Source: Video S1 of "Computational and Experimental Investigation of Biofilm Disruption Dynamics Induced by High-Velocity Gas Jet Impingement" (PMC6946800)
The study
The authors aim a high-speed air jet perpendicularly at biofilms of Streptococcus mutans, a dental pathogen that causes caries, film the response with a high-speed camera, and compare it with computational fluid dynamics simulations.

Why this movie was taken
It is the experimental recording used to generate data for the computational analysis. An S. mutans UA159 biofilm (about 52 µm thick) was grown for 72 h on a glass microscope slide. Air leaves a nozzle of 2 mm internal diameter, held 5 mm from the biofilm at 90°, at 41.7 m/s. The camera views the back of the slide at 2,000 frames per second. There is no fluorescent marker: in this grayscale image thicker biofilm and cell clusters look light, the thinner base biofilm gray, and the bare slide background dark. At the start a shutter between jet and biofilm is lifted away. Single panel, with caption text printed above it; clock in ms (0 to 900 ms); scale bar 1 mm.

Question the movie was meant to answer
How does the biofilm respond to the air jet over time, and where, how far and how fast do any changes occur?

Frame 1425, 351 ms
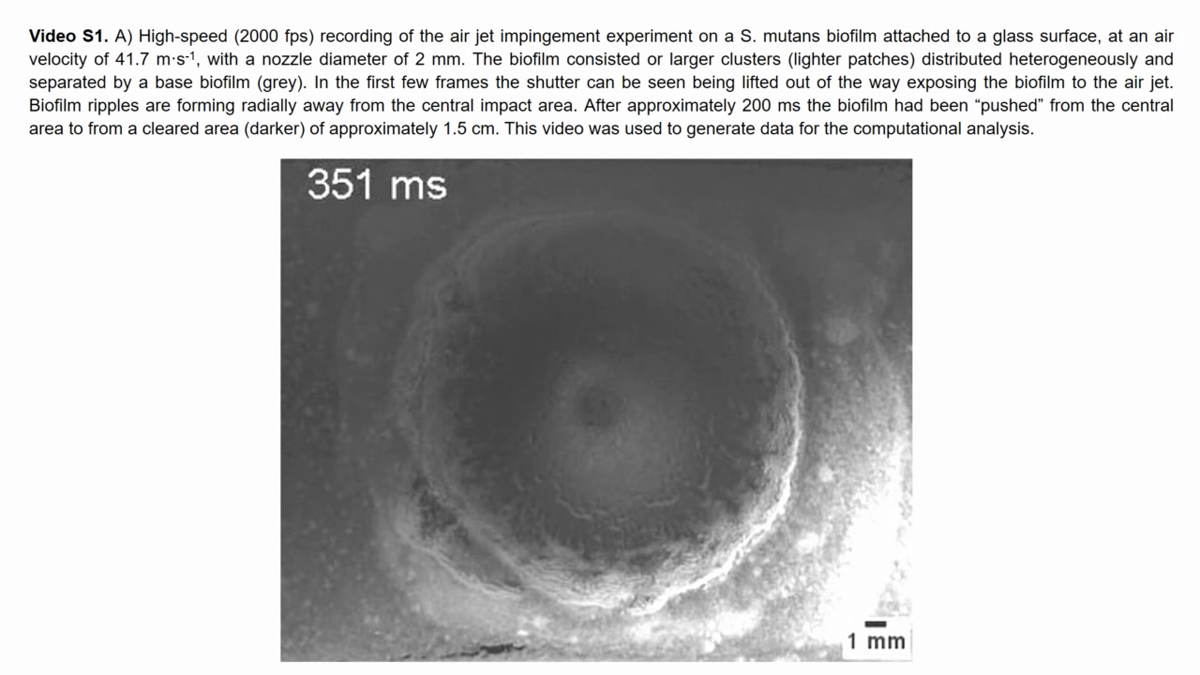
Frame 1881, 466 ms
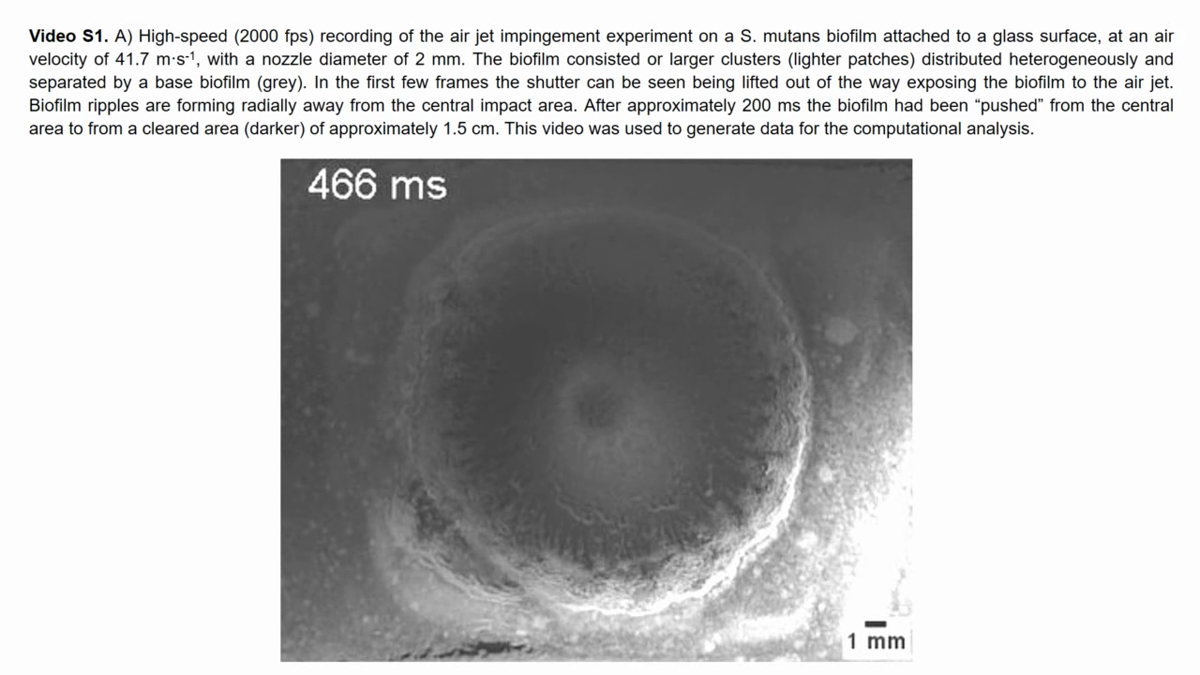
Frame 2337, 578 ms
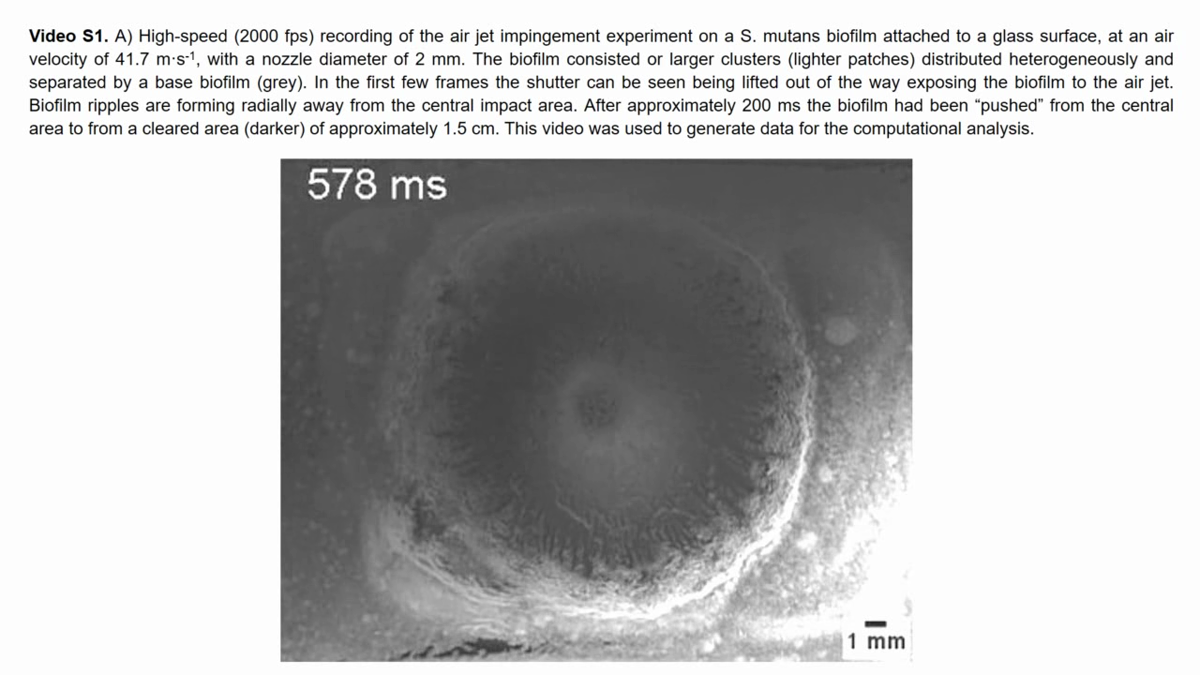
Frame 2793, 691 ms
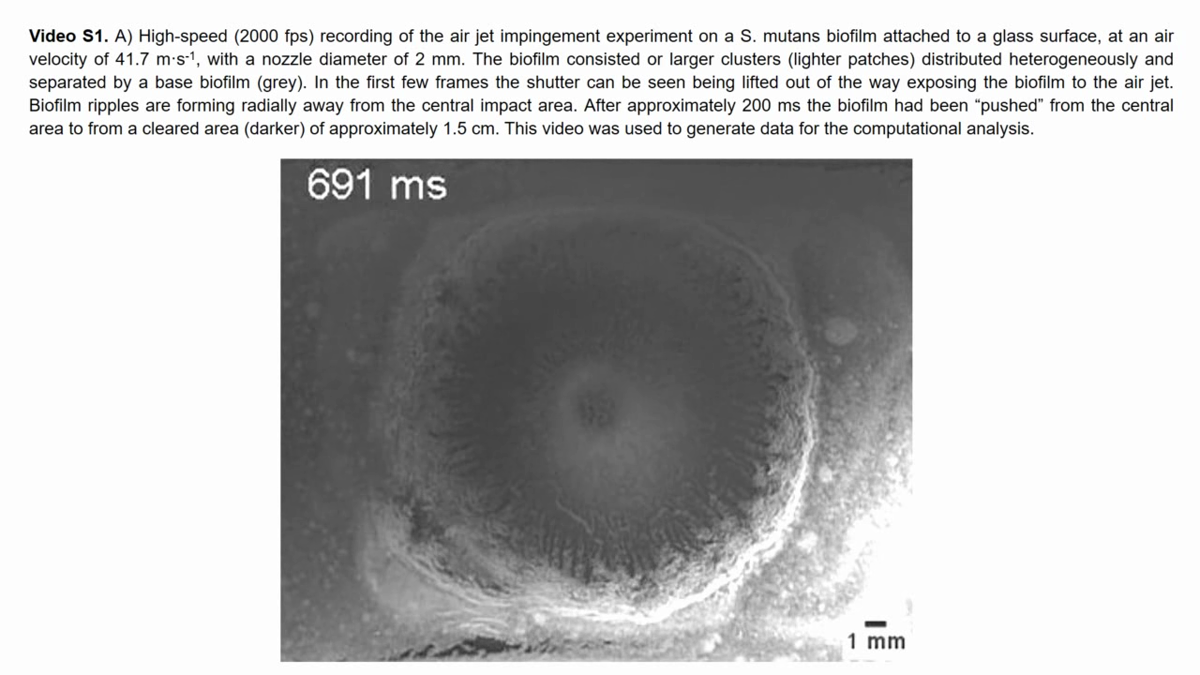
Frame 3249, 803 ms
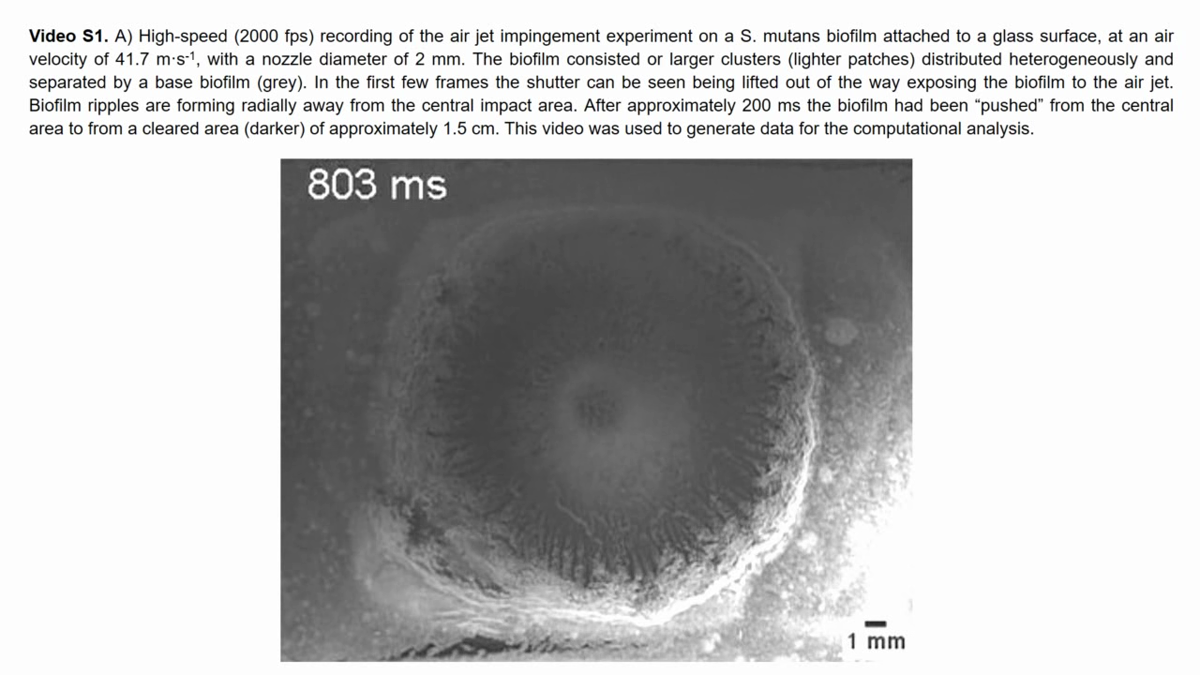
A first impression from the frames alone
The pattern switches from ring-shaped ripples to regularly spaced radial grooves. Frames: early relief is concentric (10-130 ms). From about 330-350 ms short radial grooves appear, lengthen and darken, keep a roughly sub-millimetre spacing, and hardly change after about 700-800 ms. The background and caption mention only ripples. Inference: the film passes from a travelling shear instability to a second regime. Candidates are fingering of a draining liquid, dewetting, erosion between tough matrix strands, or streamwise air vortices. A regular spacing set by thickness or surface tension would favour fluid instability; spacing inherited from original clusters would favour matrix heterogeneity.

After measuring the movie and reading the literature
Air-blown biofilm leaves fixed radial streaks behind
In one recording, after an air jet pushes a dental-plaque biofilm outward in ring-shaped ripples, fixed spoke-like streaks, roughly 0.6-0.9 mm apart but not measurably regular, appear where the film has drawn back.

What cannot be tested comes first. There is one recording, no cell-free control, no thickness map and no airflow measurement; the simulations opened are axisymmetric and stop at 20 ms. The cause of the streaks is therefore open.

What is seen is solid over about half the circle. For the first 150 ms the film carries rings. At 7.4-8.2 mm from the impact point, the share of tangential gradient is 0.38 at 100 ms, undirected at 350 ms (0.49), and radial by 500-890 ms (0.63-0.66), against 0.43-0.56 for directionless noise. Of 24 sectors, 0 were radial at 100 ms and 10 at 890 ms (0.6 expected by chance). Contrast above 4 grey levels occurs in 13 sectors, right, bottom and left; the dim upper part shows too little to judge.

In those 13 sectors the streaks appear later at larger radius in 12, and are frozen after 600 ms in 11. Four matched patches moved at most one pixel in 350 ms. Film features drift past before the fixed lines appear. So this is not one switch at 330-350 ms: outside 7.3 mm the streaks are exposed progressively, roughly from 340 to 690 ms, as the bright film draws back. A different definition of passage, tried first, showed no such relation. Nearer in, streaks form 200-300 ms after the brightness settled, so retreat alone does not explain them.

The spacing averages about 0.6-0.9 mm, but its spread, about 40%, equals that of filtered noise; the even-looking run at the bottom has only a handful of grooves. Regularity should be dropped.

I first read the grooves as channels cleared to the glass. Counting sectors did not sustain that: only 11 of 24 match the inner cleared zone, and from 30 to 90 degrees grooves are darker than it. What stands is that the groove regions lost more brightness than the ridges in 22 of 24 sectors and both then stopped changing. Residue behind the trailing edge is the best description. Fingering, patchy adhesion, continued erosion or drying, and air vortices all remain; the cluster map does not predict the streaks, though sideways sliding weakens that negative.

The source's Fig. S2 shows the streaks, yet the text found describes only ripples dying out. The nearest mechanism paper opened is dewetting of polymer films, where a lagging rim leaves fingers. The new part is modest: timing, immobility and extent of this residue in one biofilm.

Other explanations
(a) Inheritance from original clusters or patchy adhesion (25%). For: similar cluster spacing, 0.75-0.93 mm, CV 0.43-0.50. Against: same-angle correlation with the cluster map passes p<0.05 in 3 of 24 tests, all at r=130 px with mixed sign; two shift-tolerant values also just exceed their null at that radius (0.24 vs 0.23, 0.27 vs 0.19). Weak negative: film slides sideways and the shutter hides the upper half. 
(b) Fingering or dewetting of the trailing edge (35%). For: radial, fixed, exposed in sequence. Against: no selected wavelength shown; CV equals noise. Not excluded. 
(c) Drying or slow erosion of a remaining layer (25%). For: 200-300 ms delay at r=104-126 px, low sectors. Against: outer streaks follow the retreat. Drying and erosion cannot be told apart. 
(d) Streamwise air vortices (within the remaining 15%). For: aim at the impact point. Untested: air not imaged, simulation axisymmetric. 
(e) Liquid draining down the rim: against, patches do not move over 350 ms (4 of 4). 
(f) Compression, focus or drift: <5% for the 13 sectors with contrast >4; cannot be excluded for the upper sectors and inner ring. Streaks also visible in the published still.

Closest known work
Nearest opened: PMC6946800 (source). Same recording; streaks visible in Fig. S2, undescribed. Left as new: their description, timing, immobility and lack of measurable regularity. 
Nearest for mechanism, opened: PMC6510987, dewetting polymer films: thicker rim parts lag, leaving fingers. Same: residue behind a retreating rim. Differs: nanometre films, capillary drive, no air shear or cells. 
PMC8450912, opened: air puff on tear film gives concentric waves, then fingers about 2.5 mm apart. Differs: fingers on a leading ejected sheet, within milliseconds. 
PMC7441732, opened: microsprays clear round areas in dental biofilm; no streaks in matched passages. 
PMC5658628, opened: sheared staphylococcal biofilm fails cohesively, leaving biofilm behind; no pattern in matched passages. 
PMC13192325, abstract only: fingering of shear-thinning drops. 
Earlier biofilm-ripple papers by this group did not come up and were not read, so absence from print is not established.

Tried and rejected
Single switch time: rejected. Regular spacing: not supported against noise and comb controls. Streaks all round the cavity: withdrawn; contrast >4 in 13 of 24 sectors, directional above noise in 10. Channels cleared to glass: withdrawn, 11 of 24; my first sector (90-115 deg) was favourable, with floor read as 84 at r=120-128 px but 89 for the 90-105 deg sector at r=112-126 px. 0.5 as the no-direction value: wrong; baseline 0.52-0.55, up to 0.65 in single sectors. Cluster templating: no usable signal. Ripple inheritance: at 200-250 ms up to 0.23, otherwise near zero. Motion-based passage time failed (rho -0.24); the brightness-based one was adopted after that. Edge passage as sole trigger: fails at r=104-126 px. Inner ring: too near compression noise. Steepest-edge rim tracker found the outer wall and was not used.

